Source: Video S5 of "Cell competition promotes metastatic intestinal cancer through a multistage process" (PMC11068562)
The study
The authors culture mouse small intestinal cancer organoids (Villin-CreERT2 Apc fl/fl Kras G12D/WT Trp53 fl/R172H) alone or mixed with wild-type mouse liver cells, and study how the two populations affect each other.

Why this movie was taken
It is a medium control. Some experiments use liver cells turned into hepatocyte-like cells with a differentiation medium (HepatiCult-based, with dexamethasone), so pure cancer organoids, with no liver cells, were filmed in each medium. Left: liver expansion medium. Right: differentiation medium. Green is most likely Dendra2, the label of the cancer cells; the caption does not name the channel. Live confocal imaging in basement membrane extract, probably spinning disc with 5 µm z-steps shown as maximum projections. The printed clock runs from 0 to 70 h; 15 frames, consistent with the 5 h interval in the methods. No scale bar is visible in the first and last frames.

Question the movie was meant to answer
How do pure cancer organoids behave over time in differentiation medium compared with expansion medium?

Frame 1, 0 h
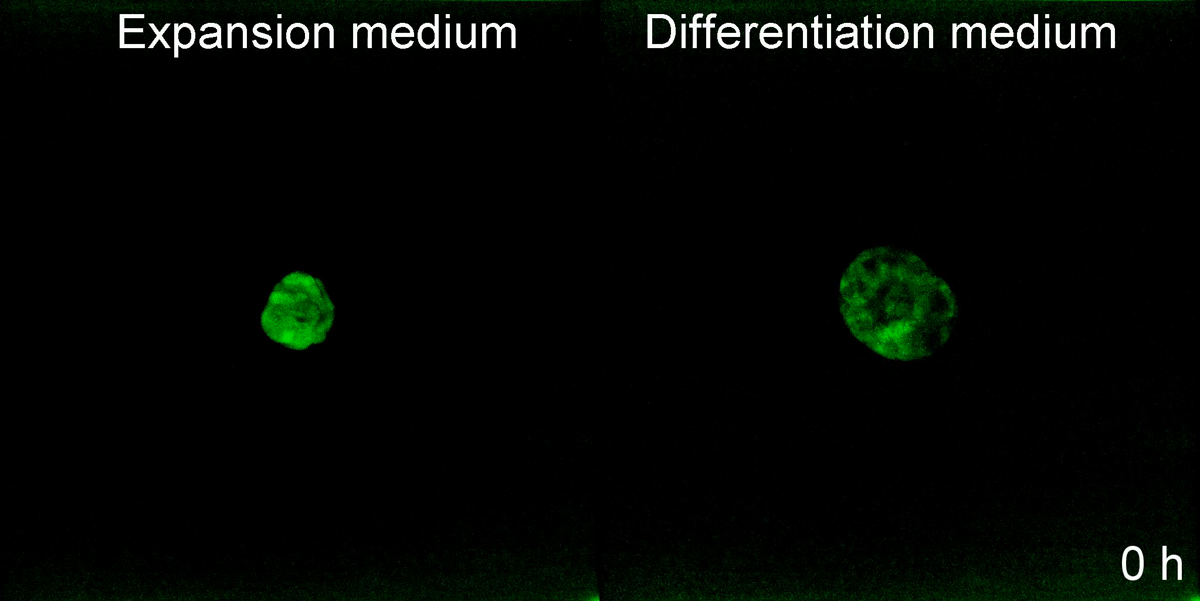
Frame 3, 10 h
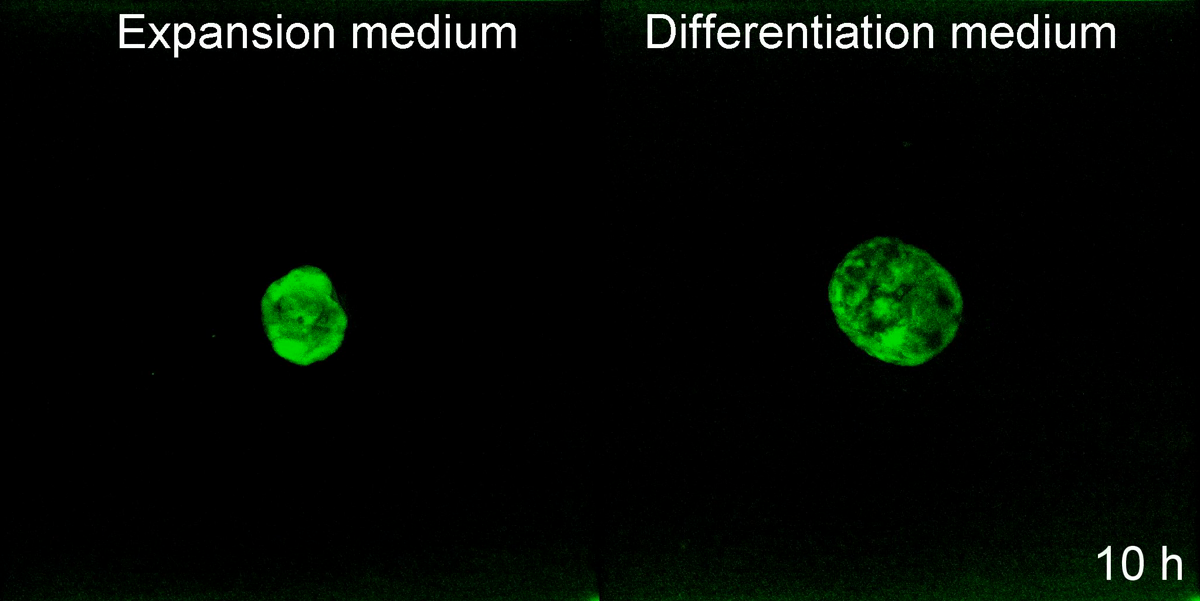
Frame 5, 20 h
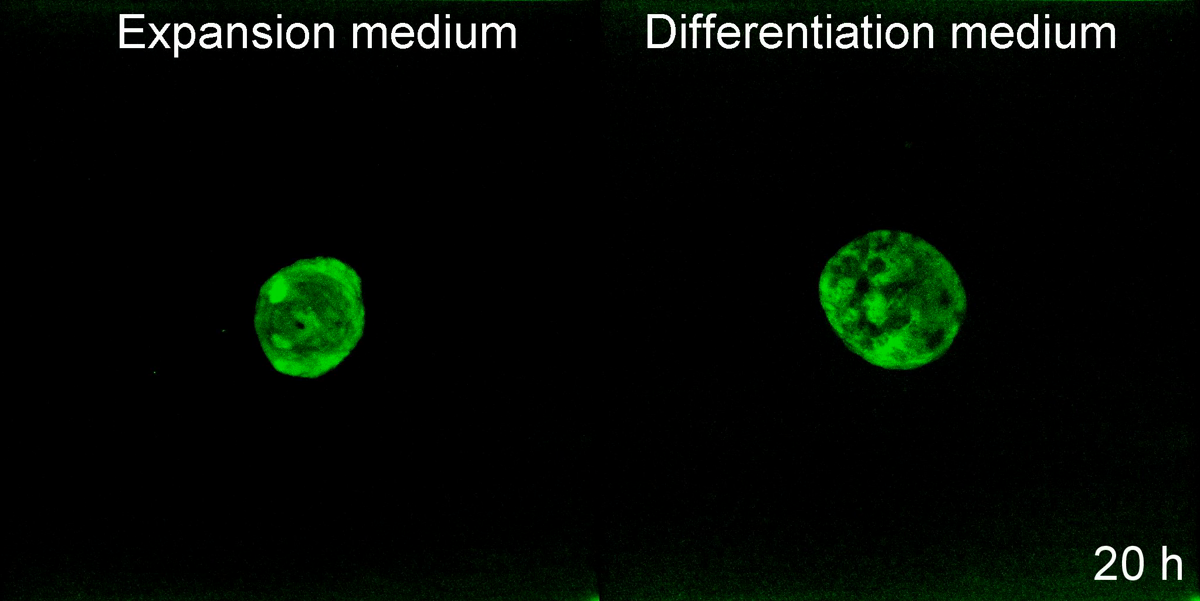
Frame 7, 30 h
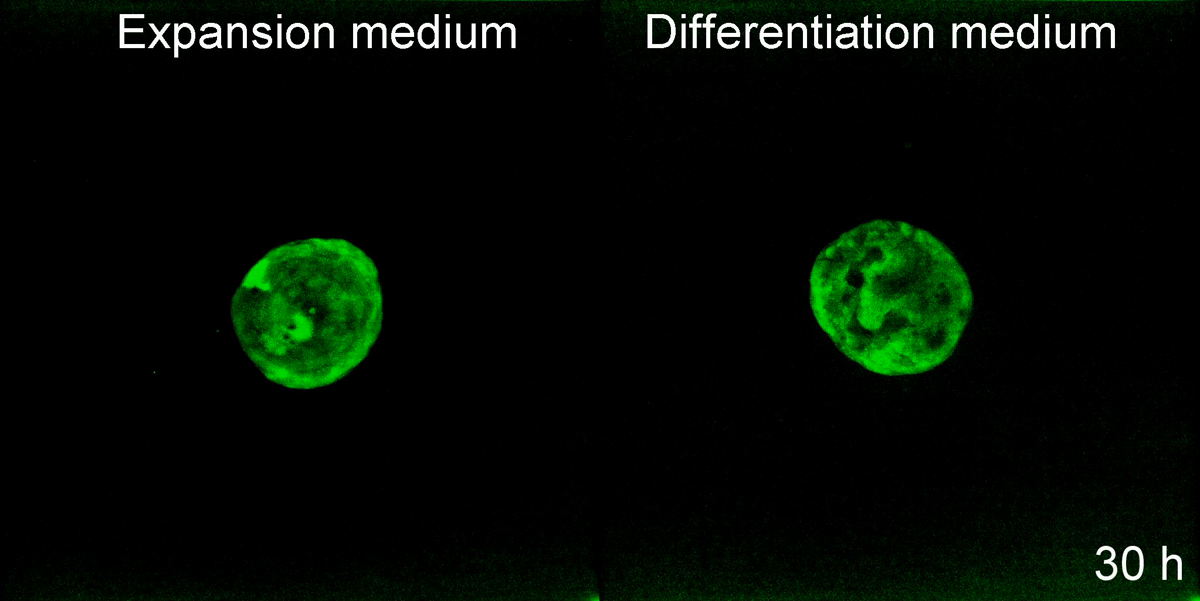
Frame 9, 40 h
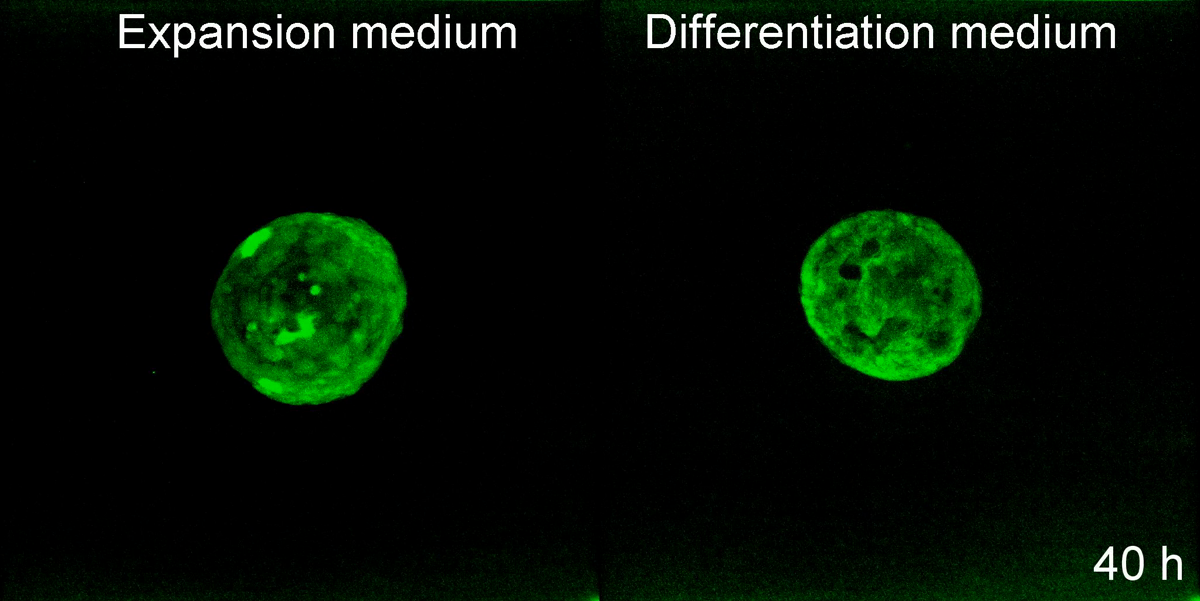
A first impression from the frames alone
Both organoids widen at similar absolute speed until about 20 h, then only the expansion-medium one roughly doubles its speed. Seen: in the first 15-20 h the two diameters increase by similar amounts per 5 h. Expansion-medium growth then steps up between 20 and 25 h, while differentiation-medium growth stays nearly constant. The step comes with or just after the appearance of the bright rim and dim interior. Inference: the large final size gap may come mainly from one event, perhaps lumen opening or the start of fluid secretion, rather than from a medium-dependent growth rate acting from the start. The notes compare relative area, which hides this early equality.

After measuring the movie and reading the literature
Apparent growth step is mostly steady proportional growth
In this one pair of tumour organoids, the early likeness in widening speed comes mostly from unequal starting sizes: from 5 h the one in expansion medium was already growing about twice as fast for its size, and a smooth speeding-up fits better than a sudden switch.

The first reader saw two tumour organoids widen at similar speed for about 20 h, after which only the one in expansion medium sped up, and suggested that a single event, perhaps lumen opening, made the later size gap. There is one organoid per medium, and only projections; volume, lumen state and cause cannot be tested here.

The outlines support part of the observation. The expansion-medium organoid gained 8-10 px of diameter per 5 h until 15 h, then 16 px, climbing to about 21 px by 40 h. The jump falls at 15-20 h, earlier than stated. The differentiation-medium organoid gained 6-10 px per 5 h, itself slowly rising. Early equality is rough: leaving out the first interval, in which that organoid is dim and its edge uncertain, speeds were 1.95 and 1.29 px/h.

The inference is not supported. The organoids began at 75 and 110 px. In proportion to size, the expansion-medium one grew about twice as fast from 5 h onward: 2.0-2.9 against 0.9-1.2 % per hour to 45 h. At equal diameters (140-200 px) it also widened about twice as fast. A small fast grower and a larger slow grower will look alike in absolute speed at first.

Over 0-40 h a smooth curve beats a break in 2 of 2 expansion-medium cancer organoids, this one and a similar-sized one in mmc3, whose largest jump comes at 25-30 h. Simulations show that the test would have found a true break.

Some results point the other way. Relative rate did rise at 15-20 h, and the jump exceeds what small outline errors would usually give. Over all 70 h a two-line break fits diameter better than a quadratic or cubic, though a slowdown in relative rate at about 42 h fits better still. One of two wild-type organoids (mmc2) favours a break at 21.5 h. The jump is clearer in the short axis, as a lobed outline rounds up. Rim contrast rises in the same interval, but it is a poor lumen measure and also rises in the other organoid without a jump.

The paper shows these organoids as stills (Fig S5G) and says the medium does not affect expansion. Its cell counts, read by eye, rise about 5.5-fold and 3.5-fold; no between-medium test is described. That is a caution, not a result. Size-dependent organoid growth is published (PMC13193477, PMC8956720).

Conclusion: acceleration is real, a discrete switch is not shown, and interest is low. Z-stack volumes and lumen scores from many size-matched organoids would decide it.

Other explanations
1) Lumen opening or onset of secretion at 15-20 h, about 10-15%. For: E's rim/core ratio rises from 1.31 to 1.60 in the same interval. Against: a weak lumen measure in a maximum projection; dark pits present from 0-5 h; D's ratio rises from about 1.0 to 1.56 with no comparable jump; in mmc3 centre the ratio falls while the organoid speeds up (nuclear label confounds this). No z-stack or inhibitor: not testable here.
2) Rounding or turning of a lobed body in projection, contributing to the small jump, about 50%. For: the jump is clearer in the minor axis. Against: minimum Feret width is noisy (8.0, 4.8, 12.3, 16.2, 12.1) and maximum width also rises somewhat; no 3D test.
3) Starting size alone explains the whole gap with no medium effect, about 15%. For: PMC13193477. Against: the gap persists at matched diameter, though not at matched age; PMC8956720 reports a size effect in mouse organoids and none in patient organoids.
4) Individual variation between two organoids rather than medium: cannot be excluded with n = 1 each.
5) Threshold artefact: rejected for E (under 3 px shift at 0-15 h), likely for D's first interval.
6) Different magnification: unlikely, scale bars in Fig S5G and G' are near-equal.

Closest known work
PMC13193477 (opened, passages), nearest: in mouse BRAF-mutant colon cancer organoids, smaller starting size goes with faster relative growth. Same: starting size must be considered when comparing growth. Differs: other genotype, day 1 to day 8 areas, no continuous curve or medium pair.
PMC8956720 (opened, passages): about 3500 mouse colon cancer organoids tracked over 48 h; of the baseline conditions tested only starting size altered growth, with a change point at 308 µm in size (not time); patient organoids showed no size effect. Same: individual diameter growth, very variable. Differs: two time points, so no time breakpoint.
PMC11269295 (opened, passages): pancreatic cancer organoid lumens form by fluid intake and microlumen fusion or by cell death; not a test of a growth step here.
PMC11068562 (source, opened): expansion in both media as cell counts.
PMC5620202 (abstract only): dexamethasone slows some colon cancer lines; a lead only.
Left as new: only this pair's diameter curves, n = 1 each.

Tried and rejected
Thresholds 20-50; linear, quadratic, cubic, exponential, log-quadratic, break and log-break fits; simulations of power and noise; matched-diameter comparison; Feret and ellipse axes; rim/core ratio (inconclusive). My first report said neither wild-type organoid had a jump near 20 h; a check corrects this: mmc2 favours a break at 21.5 h over 0-40 h (RMSE 0.69 against 1.21 for quadratic), and a smooth curve over 0-60 h. D over 0-40 h is best fitted by a cubic, and over 0-70 h slightly favours a break at 32.5 h (BIC 14.2 against 16.4), so break fits are not specific to expansion medium. mmc3 right is noisy and gradual; mmc3 bottom overlaps a neighbour late and was not used; mmc7 organoids were not reliably segmented; mmc4 was only viewed.

